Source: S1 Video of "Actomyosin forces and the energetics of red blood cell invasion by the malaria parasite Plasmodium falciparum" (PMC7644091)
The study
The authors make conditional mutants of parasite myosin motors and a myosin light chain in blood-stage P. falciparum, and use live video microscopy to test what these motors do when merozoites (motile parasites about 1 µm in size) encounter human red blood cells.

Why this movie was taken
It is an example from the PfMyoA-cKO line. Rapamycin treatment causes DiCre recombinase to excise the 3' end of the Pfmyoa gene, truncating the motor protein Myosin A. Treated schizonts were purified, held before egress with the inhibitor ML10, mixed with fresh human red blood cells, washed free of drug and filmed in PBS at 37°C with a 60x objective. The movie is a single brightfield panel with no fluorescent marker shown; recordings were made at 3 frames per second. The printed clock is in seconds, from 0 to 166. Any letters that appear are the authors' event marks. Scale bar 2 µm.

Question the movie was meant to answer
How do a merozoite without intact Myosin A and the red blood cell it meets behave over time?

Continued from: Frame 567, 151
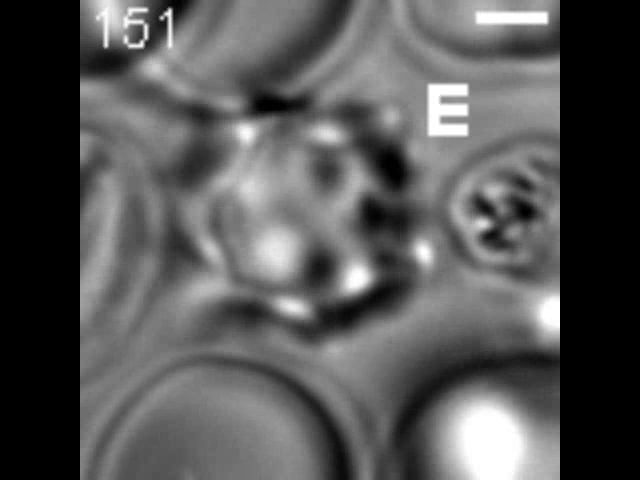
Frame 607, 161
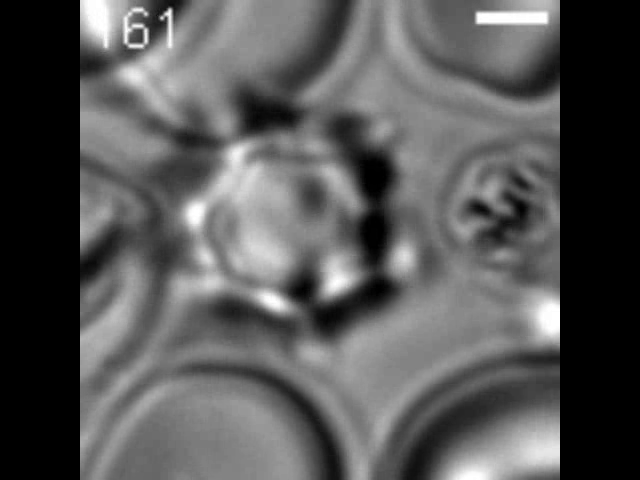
The red cell holds its echinocyte shape, with membrane still shifting among projections but little further shrinkage: it stays about 6 µm across, spicules included. The far flank, smoother until now, becomes scalloped around 155 to 156 and has a distinct bright knob by 161, so nearly the whole rim carries projections. The flank beside the parasite contact goes from separate knobs to a more continuous band, then to two dark lobes joined at a narrow waist. The bilayer probably keeps bulging between skeletal attachments, though tilt or focus changes, also seen in the lower neighbour around 160, contribute.

The compact body at the rim nearly meets the parasite remnant at 156 to 158, then withdraws with the host, reopening a gap of about 1 µm. It is probably the merozoite, still bound outside, although a spicule remains possible. The paired dark spots fade and return while drifting together, further favouring surface relief over an internalised parasite. There is no sign of entry or of recovery to a disc.

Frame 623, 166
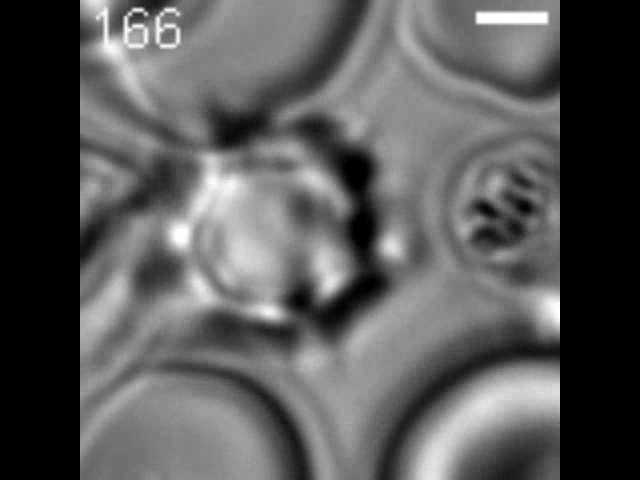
The red cell ends the recording as a stable echinocyte, with its parasite contact probably still intact and no sign of entry. Its size and crown of projections barely change. The cell drifts roughly 0.4 µm away from the parasite remnant and seems to turn by several degrees, since knobs on opposite flanks move in opposite directions. The compact body at its rim follows this motion while the gap to the remnant widens, so it is bound to the host. It is probably the merozoite, although a spicule tip is still possible.

The dark spot inside the host blurs at 165 as focus shifts across the field, consistent with surface relief rather than an internalised parasite.

About 150 seconds after contact, the sequence is adhesion, at most slight deformation, and echinocytosis without invasion. This fits apical secretion proceeding while truncated Myosin A cannot supply entry force, and it matches the behaviour reported for merozoites whose actin is blocked with cytochalasin D (PMC4344246). One cell cannot prove that, because intact merozoites sometimes fail too, and recovery could come later.

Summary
A red cell's shape depends on the balance between its bilayer and spectrin skeleton, and an invading merozoite must attach, secrete and then pull itself in. Here a merozoite a little over 1 µm across reached the central red cell by about clock 13, probably carried by fluid. Its adhesive bonds held while the host drifted and was crowded, including at 38 and 95, when clear gaps separated it from the nearby parasite remnant. Between 20 and 125 it rocked back and forth over about 2 µm of rim with a net shift of only about 1 µm, which fits rolling or host rotation better than steady gliding. The rim beneath it was set inward by no more than about 0.4 µm and did not deepen. Most larger bends before 120 followed pressure from neighbouring cells.

From about 120 the host changed shape by itself, with a corner and concavity on a freed flank by 125 ("E"). Projections appeared from 129 to 136, including a lobe right beside the merozoite, and narrower spicules crowned a contracted body by 147. Secreted parasite material probably upset the bilayer-skeleton balance. The host remained an echinocyte at 166, with a compact body, probably the merozoite, still outside.

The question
A merozoite from the treated Myosin A line attached persistently, deformed its host at most slightly and did not visibly enter, yet the host became an echinocyte. Frames at 38, 95 and 125 show the parasite outside; 125 to 147 show echinocytosis developing, and 166 shows it persisting. The authors mark attachment and echinocytosis here but no deformation or entry, whereas their companion movie of a Myosin B mutant that invades carries both marks before echinocytosis. The movie answers clearly how this pair behaved up to 125. The merozoite can be followed to a compact body at 147, but spicules make its final position less certain. It answers only partly what Myosin A does: the pattern fits attachment and probable apical secretion without the force for entry, as reported for merozoites treated with cytochalasin D (PMC4344246). This is one cell without an untreated control of the same line, truncation was not verified in this parasite, and secretion and the junction are invisible.

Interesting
1. Echinocytosis began roughly 105 to 110 seconds after contact. In untreated parasites the published stage averages add up to about 50 to 60 seconds (PMC4344246). The delay could reflect slow apical orientation, late secretion or slow host response. I am confident of the delay, but not its cause. Calcium imaging in the host with a labelled rhoptry protein, compared with untreated parasites, would time each step.

2. Buckling appeared beside the merozoite and on the opposite flank within a few seconds, while neighbouring red cells kept smooth outlines, even the one whose shading changed sharply after 147. A signal probably spread through this one host as ions or lipids. I am fairly confident of the pattern, though focus affects which bumps show. Calcium and lipid-asymmetry reporters, with calcium-free medium, would test the cause.

3. A pale break in the host's rim travelled with the merozoite from the mid-30s to 125 without deepening. Adhesion alone may bend the membrane, residual motors may pull, or the parasite may simply shade the rim it overlaps. Confidence that it is a real dent is moderate to low. Three-dimensional membrane imaging with cytochalasin D, or blocking receptor binding, could separate these.

